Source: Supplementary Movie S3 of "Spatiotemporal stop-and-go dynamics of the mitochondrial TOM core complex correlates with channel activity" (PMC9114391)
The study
The authors purify the TOM core complex (TOM-CC), the protein import pore of the mitochondrial outer membrane, from the fungus Neurospora crassa. They put it in an artificial lipid bilayer resting on a thin agarose hydrogel and record single molecules optically, without electrodes or applied voltage. TOM-CC is a dimer with two Tom40 pores.

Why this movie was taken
To follow position and ion flux of individual TOM-CC molecules together, on non-modified agarose. No cells are present. The protein carries no dye: calcium passing through it lights up Fluo-8 near the membrane, seen by TIRF microscopy, so each spot marks a molecule and its brightness reports calcium flux. Left: TIRF image with boxed spots. Right: their accumulated tracks. Colours give the authors' brightness class: green high (SH, read as two pores open), yellow intermediate (SI, one open), red low (SL, both closed). Recorded at 47.5 frames per second for 60 s; clock printed top right. Scale bar 5 µm. A title card comes first.

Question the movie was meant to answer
What relation, if any, is there between a molecule's lateral movement and its brightness over time?

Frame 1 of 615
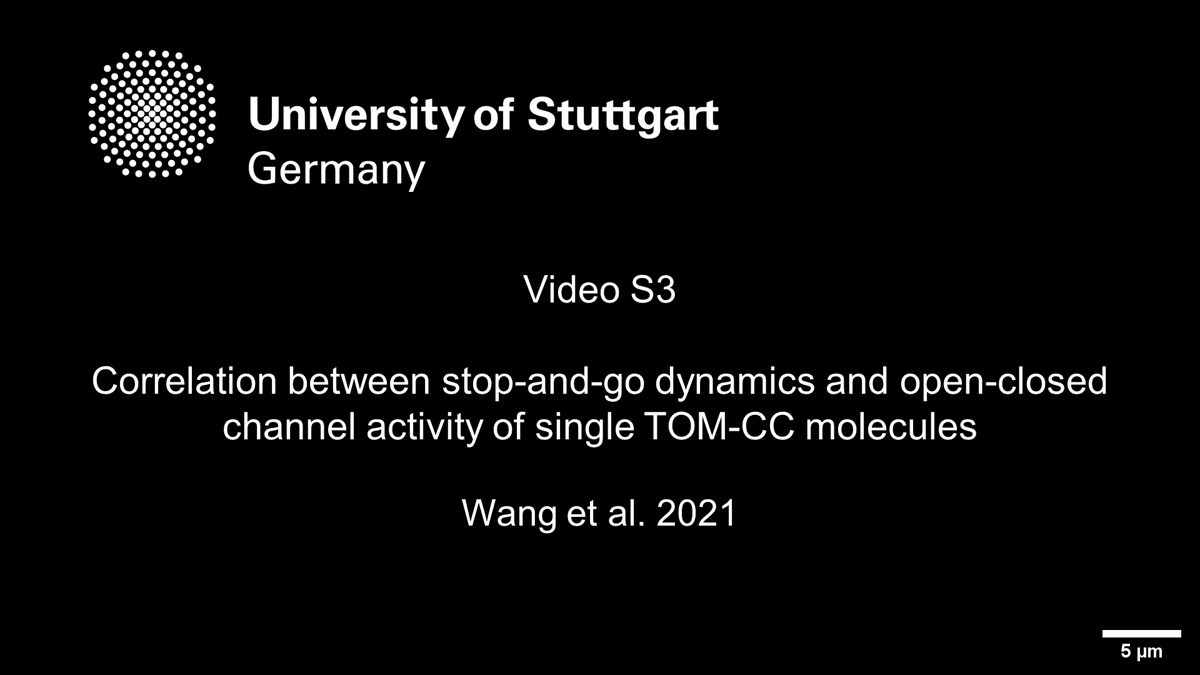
TOM-CC is the gate through which nearly all nuclear-encoded proteins enter mitochondria. In the fungal complex, two Tom40 β-barrels form the pores, held together by Tom22 and flanked by the small subunits Tom5, Tom6 and Tom7; Tom22 also extends soluble domains beyond the membrane. In the organelle these pores pass unfolded precursor polypeptides, but they are water-filled and conduct ions too, and electrophysiology on other preparations shows them switching between two-open, one-open and closed levels.

Here the purified complex sits in a lipid bilayer on agarose, where calcium flowing down its gradient through Tom40 binds Fluo-8 beside the membrane. Each molecule should therefore report its own position and permeability at once. With no applied voltage, gating would have to come from thermal fluctuation or from contacts the protein makes. A domain that protrudes from the bilayer could, in principle, catch on the hydrogel and slow diffusion, so the test is whether brightness changes when a molecule slows or stops.

No molecule is visible yet: this is the title card, so the complexes' state is unknown. Its wording announces a correlation between stop-and-go motion and channel activity, which is the authors' conclusion and still has to be judged from the tracks.

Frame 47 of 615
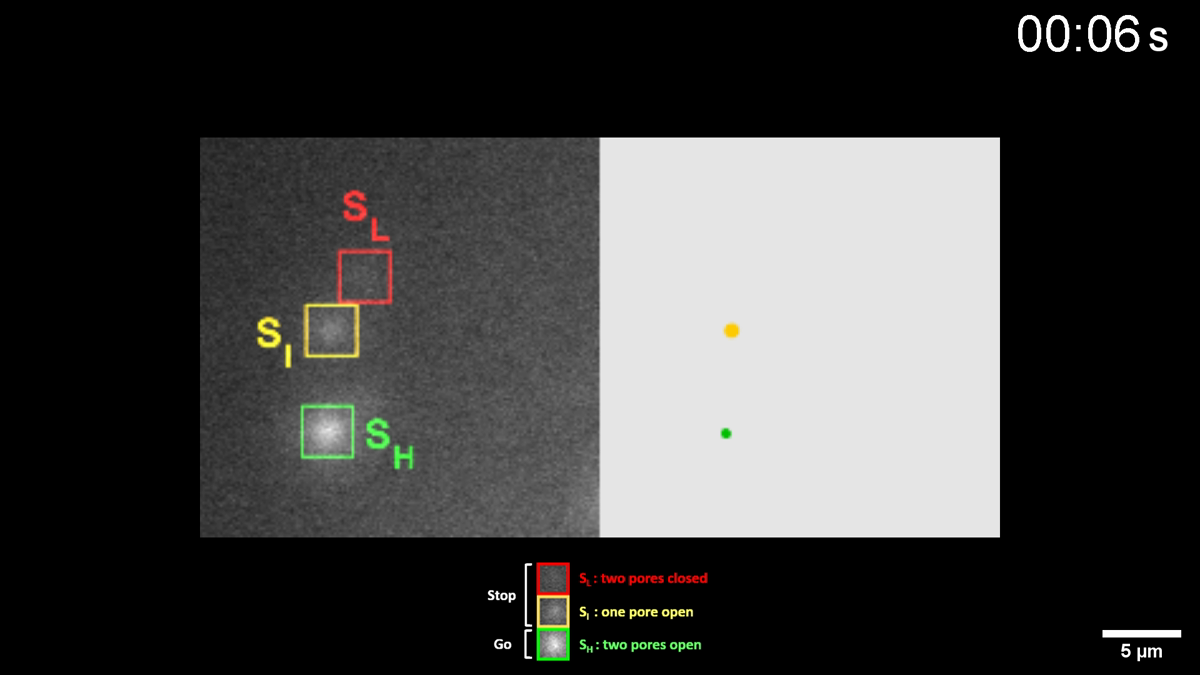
Individual TOM-CC molecules are now visible through the calcium they pass, and they differ sharply in permeability within the same membrane. The SH molecule feeds a bright Fluo-8 plume with a halo a few micrometres wide, far larger than the protein. Calcium-bound dye probably spreads from the pore mouth before it dilutes or leaves the evanescent field. The SI molecule, about 6 µm away, gives a much weaker glow, and the SL site barely exceeds background.

Three levels suit a dimer with two, one or no conducting Tom40 pores, but this single view cannot exclude other causes, such as two complexes sharing a bright spot. The SL site especially needs its history to show that a molecule is there.

The tracks hold only one position each for SH and SI, so no movement can yet be judged. The "stop" and "go" labels are the authors' assignments, still untested here.

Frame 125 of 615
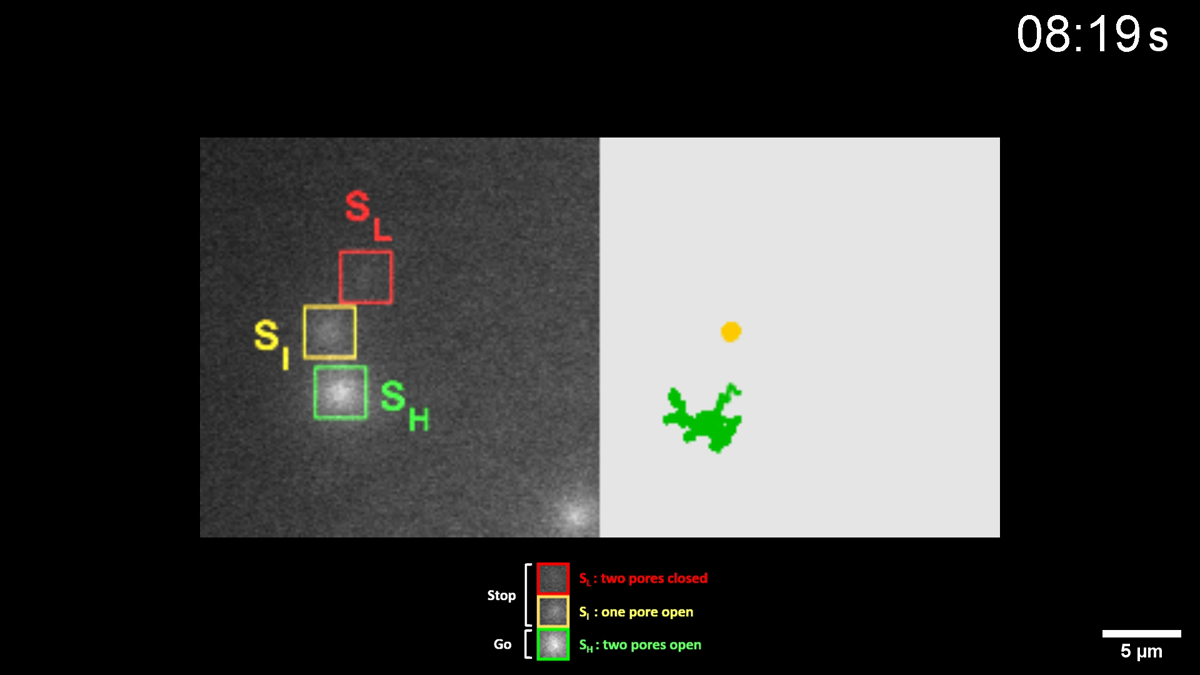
The two conducting complexes now differ in mobility as well as in permeability. The SH molecule diffuses freely in the bilayer while passing calcium, and in about 8 s its convoluted track spreads over roughly 5 µm, as expected of a random walk. The SI molecule keeps its weak Fluo-8 glow within about 0.2 µm, apart from one momentary drop to SL at 0.3 s, so something probably holds it, perhaps a protruding Tom22 domain caught on the agarose. A second bright, unlabelled molecule enters at the edge of the field by about 7 s, another case of high flux with movement.

The wandering complex also closes twice, briefly. At 2.6 s its plume is gone and SH flux is back by 2.8 s, about 1.1 µm from where it was last bright. It is SI at 5.4 s, SL at 5.6 s and SH again by 5.8 s, about 0.7 µm from its SI position. If this is one molecule, the loss of conduction is reversible, which argues against bleaching or denaturation. Closing through SI suggests that its two Tom40 pores can shut one after the other. Neither dark spell lasts more than about 0.4 s, and the molecule comes back displaced by distances ordinary for free diffusion, so these closures show no clear arrest, though a dark molecule is hard to localise.

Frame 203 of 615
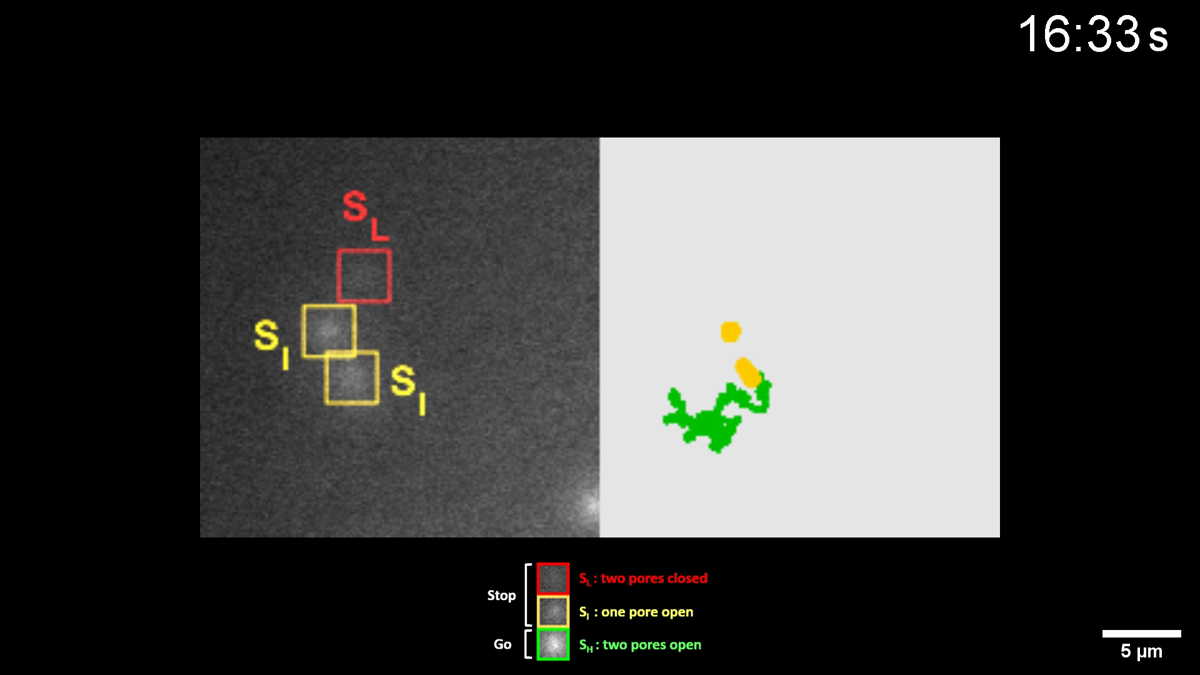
The wandering TOM-CC has now settled and dropped to the intermediate level. It is SL at 9.4 and 9.6 s, conducts as SH again from 9.8 to 10.9 s, and glows as SI at 11.1 s. From then to 16.5 s it holds that level within about 0.2 µm, apart from one track spur of about 1 µm near 12.6 s, after wandering several micrometres as SH. One traceable spot passing through all three levels favours two Tom40 pores in one dimer over chance overlap of two complexes.

The bright molecule at the field edge keeps moving with strong flux, so bleaching or fading of the calcium gradient is not dimming everything. The settled complex has probably caught the agarose, perhaps through Tom22, with one pore shut. Arrest and dimming arise together within about 0.2 s, during a last shift of about 0.5 µm, so which comes first stays open. The earlier dark spell differs: the complex comes back about 1.1 µm from where it was last bright, so closure alone did not pin it. The held neighbour also drops to SL for a single view at 16.4 s without leaving its site, so a held dimer can shut its remaining pore briefly.

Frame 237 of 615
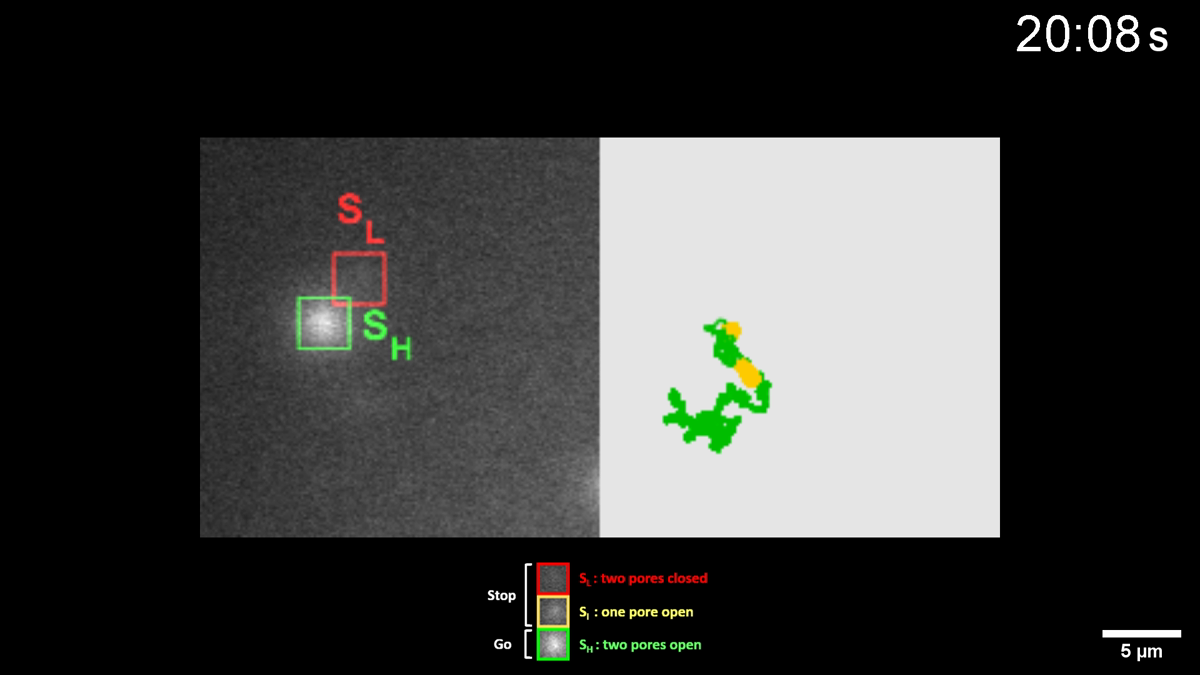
The arrested TOM-CC dimer appears to have reopened and resumed diffusion. It is still SI at its resting place at 17.0 s. By 17.2 s it shines as SH, shifted about 0.6 µm, and it then wanders several micrometres by 20 s, passing strong calcium flux throughout. Its neighbour is still scored SI when the jump occurs, so overlap of the two plumes does not explain it. The closed Tom40 pore has probably reopened as the complex came free of the agarose. Opening and the first shift fall in the same 0.2 s, so which causes which stays open.

No spot remains at the vacated resting site, as expected if the complex that opened is the one that left. The neighbour's SI label disappears at 17.4 s, but its glow still shows as a shoulder at its own site at 17.4 to 17.6 s. It therefore probably kept conducting and lost its label to the brighter plume. Once SH moves over that site, from about 19 s, the two cannot be told apart, and a swap of identities would go unnoticed. A faint, fixed, unlabelled glow about 1.7 µm beyond the resting site was already there before this molecule arrived, so it is probably another weakly conducting complex. The SL site remains faint and essentially fixed.

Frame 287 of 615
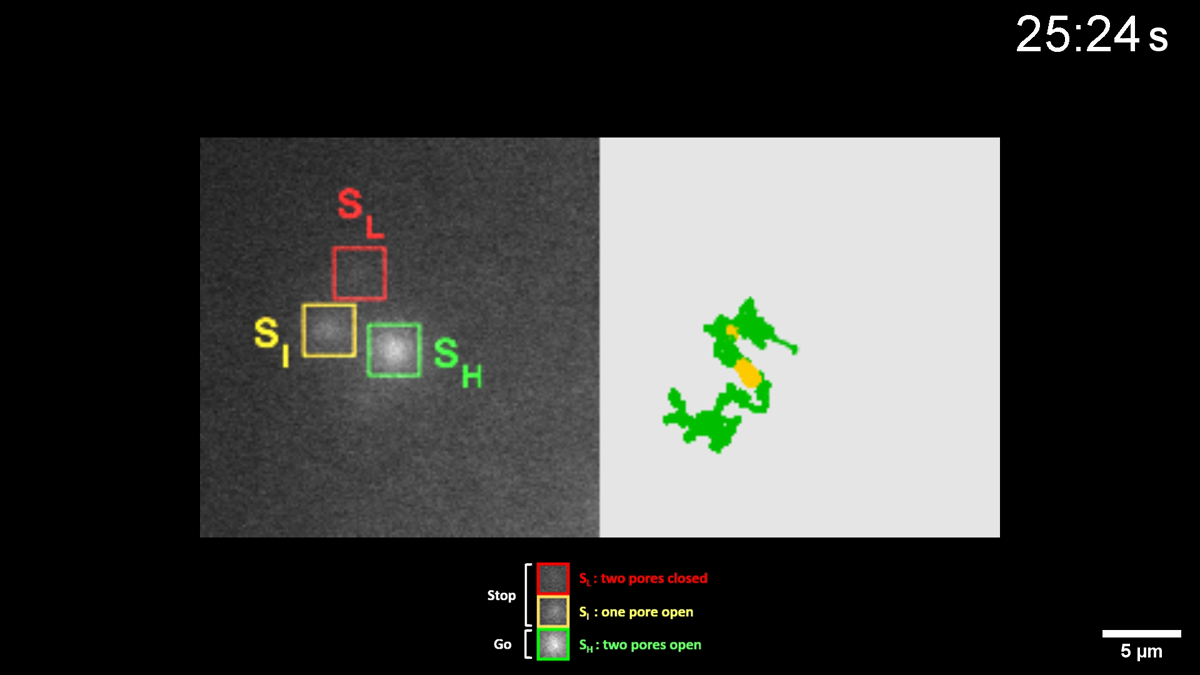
The mobile TOM-CC keeps diffusing and passing calcium at the SH level, probably with both Tom40 pores open. It lingers for several seconds near its anchored neighbour, then moves roughly 3 to 4 µm in the last second without dimming. Irregular spread of this kind is ordinary for diffusion, so lingering alone need not mean tethering.

The neighbour probably conducted throughout. Its glow shows as a shoulder beside SH whenever the two separate, near 21.5 and 23.5 s, and as a distinct SI spot in the same place by 25.4 s, once SH has moved off. Its return to one site at one level fits a complex held by the agarose with one pore shut, though the two could have swapped while merged.

The SL site's brief SI label near 21.5 s coincides with overlap by the SH plume, so spillover explains it better than pore opening. The faint unlabelled glow, about 1.7 µm from the place where the mobile dimer had rested, stays fixed, as expected of another weakly conducting complex.

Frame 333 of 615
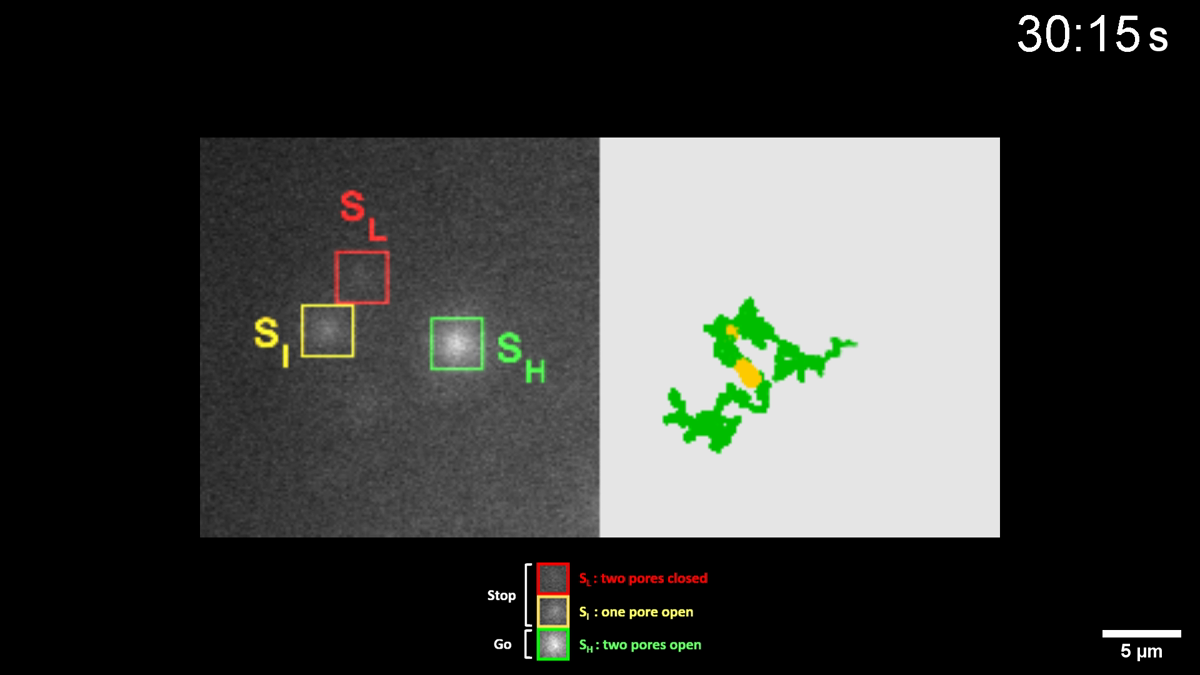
The mobile TOM-CC keeps diffusing while conducting, probably with both Tom40 pores open for most of the interval. It first hovers a few micrometres from its neighbour, then travels away to about 8 µm from it, adding only SH track.

Its calcium signal weakens near 28.6 s to about two thirds of the SH level, still clearly above SI, and is fully back within about 0.2 s, so the track stays classed as SH. It moved about 0.9 µm into the dip and about 0.5 µm out of it, ordinary steps for this molecule. A pore may have flickered shut for less time than the calcium-bound dye takes to clear, or the signal is noise. Either way, no arrest accompanied it.

The neighbour holds the same SI glow and position with the SH plume now far off, so this signal is its own flux, consistent with a tethered, half-open dimer. The SL site stays faint and fixed.

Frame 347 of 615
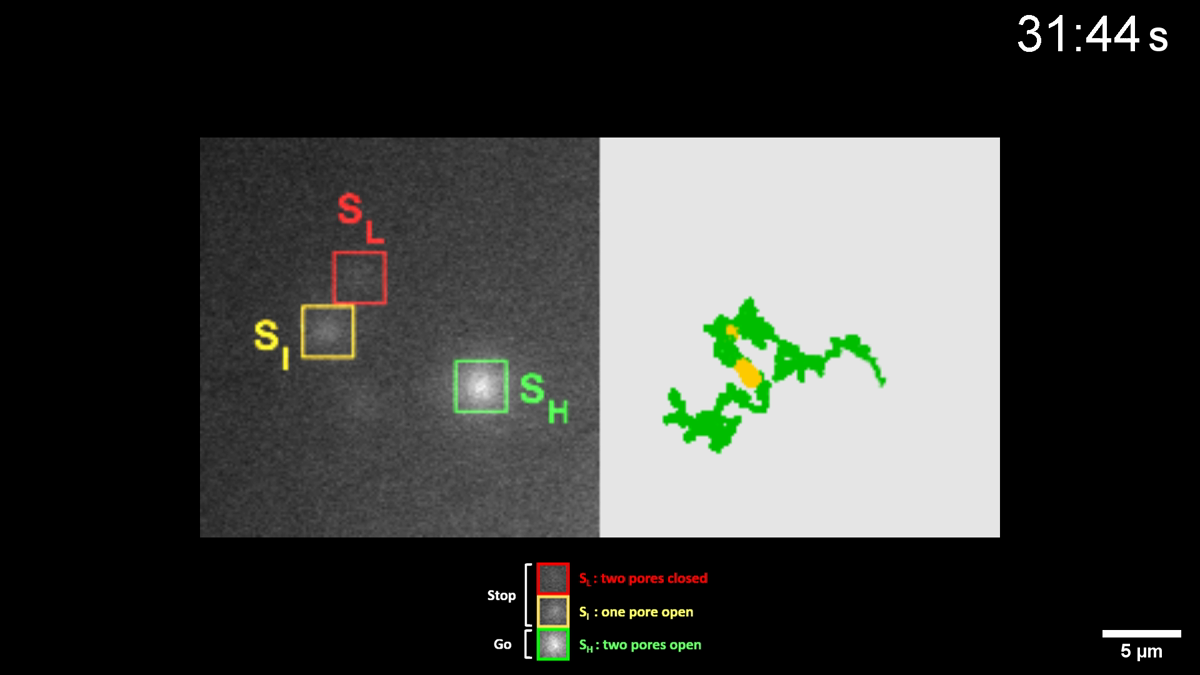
The mobile TOM-CC keeps diffusing freely while its calcium flux dips and recovers, without leaving the SH class. It first jitters within about 1 µm. Its Fluo-8 signal then weakens near 31.1 s to about two thirds of its level, still above the neighbour's SI, and is full again at 31.3 s. A shallower dip follows near 31.6 s and is over by 31.8 s.

The complex does not pause for either dip. It moves about 0.9 µm into the first and about 1.1 µm out of it, then close to 1 µm into the second and about 1.1 µm out. Partial dimming therefore does not require arrest. Probably a Tom40 pore flickered too briefly for calcium-bound dye to clear, though noise in dye signal or focus could do the same. Net travel of about 3 µm in 1.5 s needs nothing beyond ordinary diffusion.

The SI neighbour stays put at a steady level, so the dips belong to the mobile molecule and not to the illumination.

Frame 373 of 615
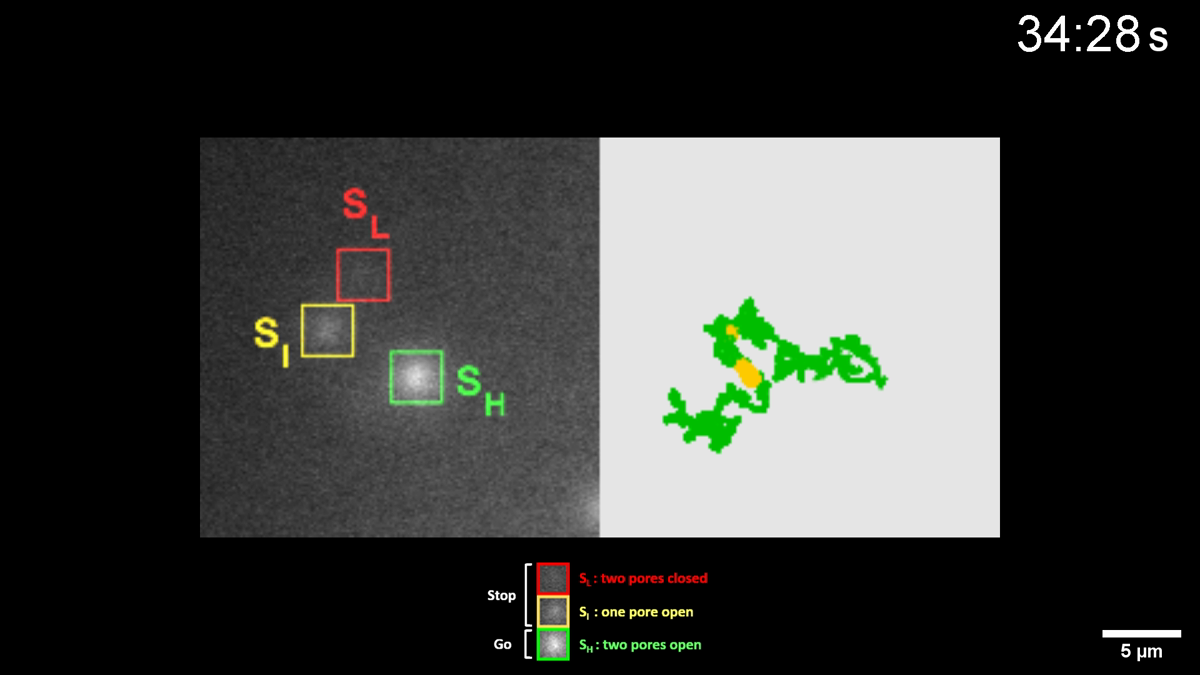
The mobile TOM-CC dimer stays in the high-flux state for most of this interval as it diffuses back into membrane it crossed earlier, so its two Tom40 pores are probably open until a brief visit to SI at 33.9 s. It moves about 2.5 µm at full brightness. Its Fluo-8 plume dims slightly at 32.8 s, after a step of about 1 µm, and is full again 0.2 s later.

The deeper drop comes at 33.9 s, when the complex is scored SI at about half its SH brightness, after another step of about 1 µm. SH flux is back by 34.1 s. The complex then stays within about 0.25 µm until 34.3 s before moving on, so here a lower-flux moment opens a short pause. The pause continues at full flux, however, and 0.4 s of small steps is not unusual for diffusion, so this one case is only a weak hint of agarose contact.

The SI neighbour keeps its position and flux, as expected of a tethered complex, and SL stays faint. A strongly conducting molecule appears at the field edge by about 34 s, perhaps the earlier visitor, showing that the calcium gradient persists.

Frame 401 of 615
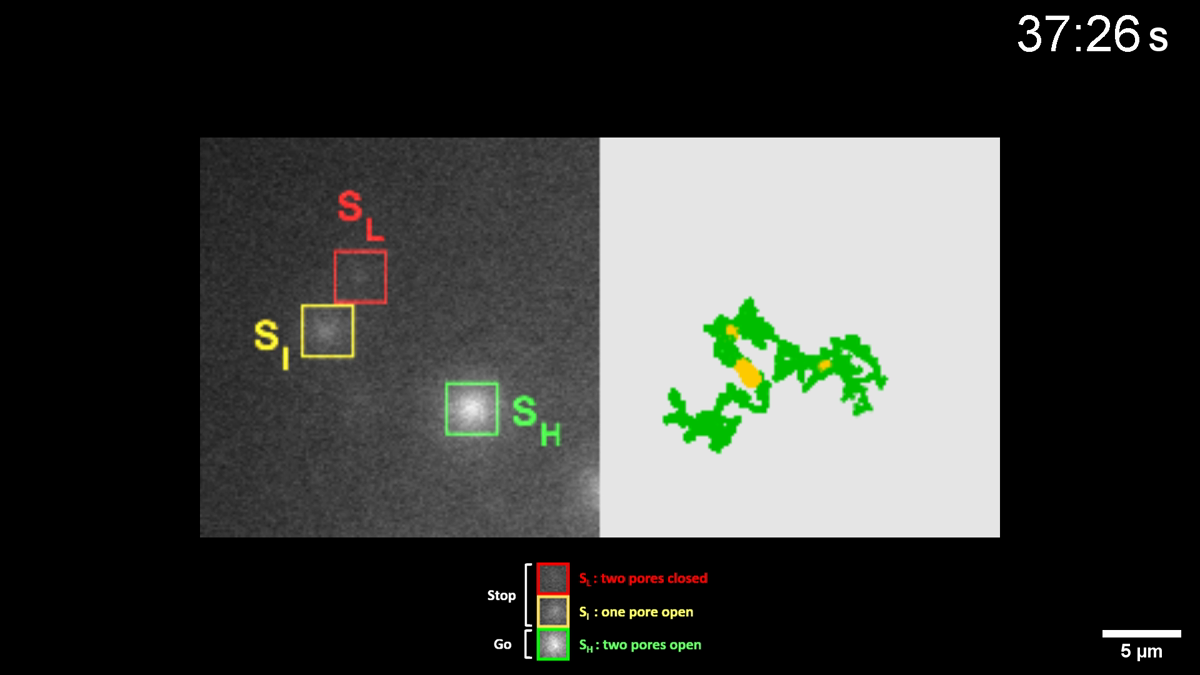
The mobile TOM-CC dimer dips briefly to intermediate permeability and diffuses on, so one Tom40 pore probably closed and reopened. A compact SI patch, under 1 µm long, enters its track by 35.1 s, when its plume has fallen to about two thirds of its former level. Flux is nearly full by 35.4 s and full by 35.6 s.

This visit brings no clear stop. The complex moves about 0.6 µm into the dip and about 1 µm out of it within 0.2 s each, ordinary steps for this molecule. The SI patch is compact because the state lasted a fraction of a second, so compactness alone does not show capture by the agarose. Conversely, the molecule stays within about 0.7 µm from 36.0 to 36.6 s at full SH flux. The edge molecule also lingers within about 2 µm while conducting strongly. A small displacement therefore need not mean capture or closure.

The neighbour stays at its SI site and level, so the dip belongs to the mobile molecule.

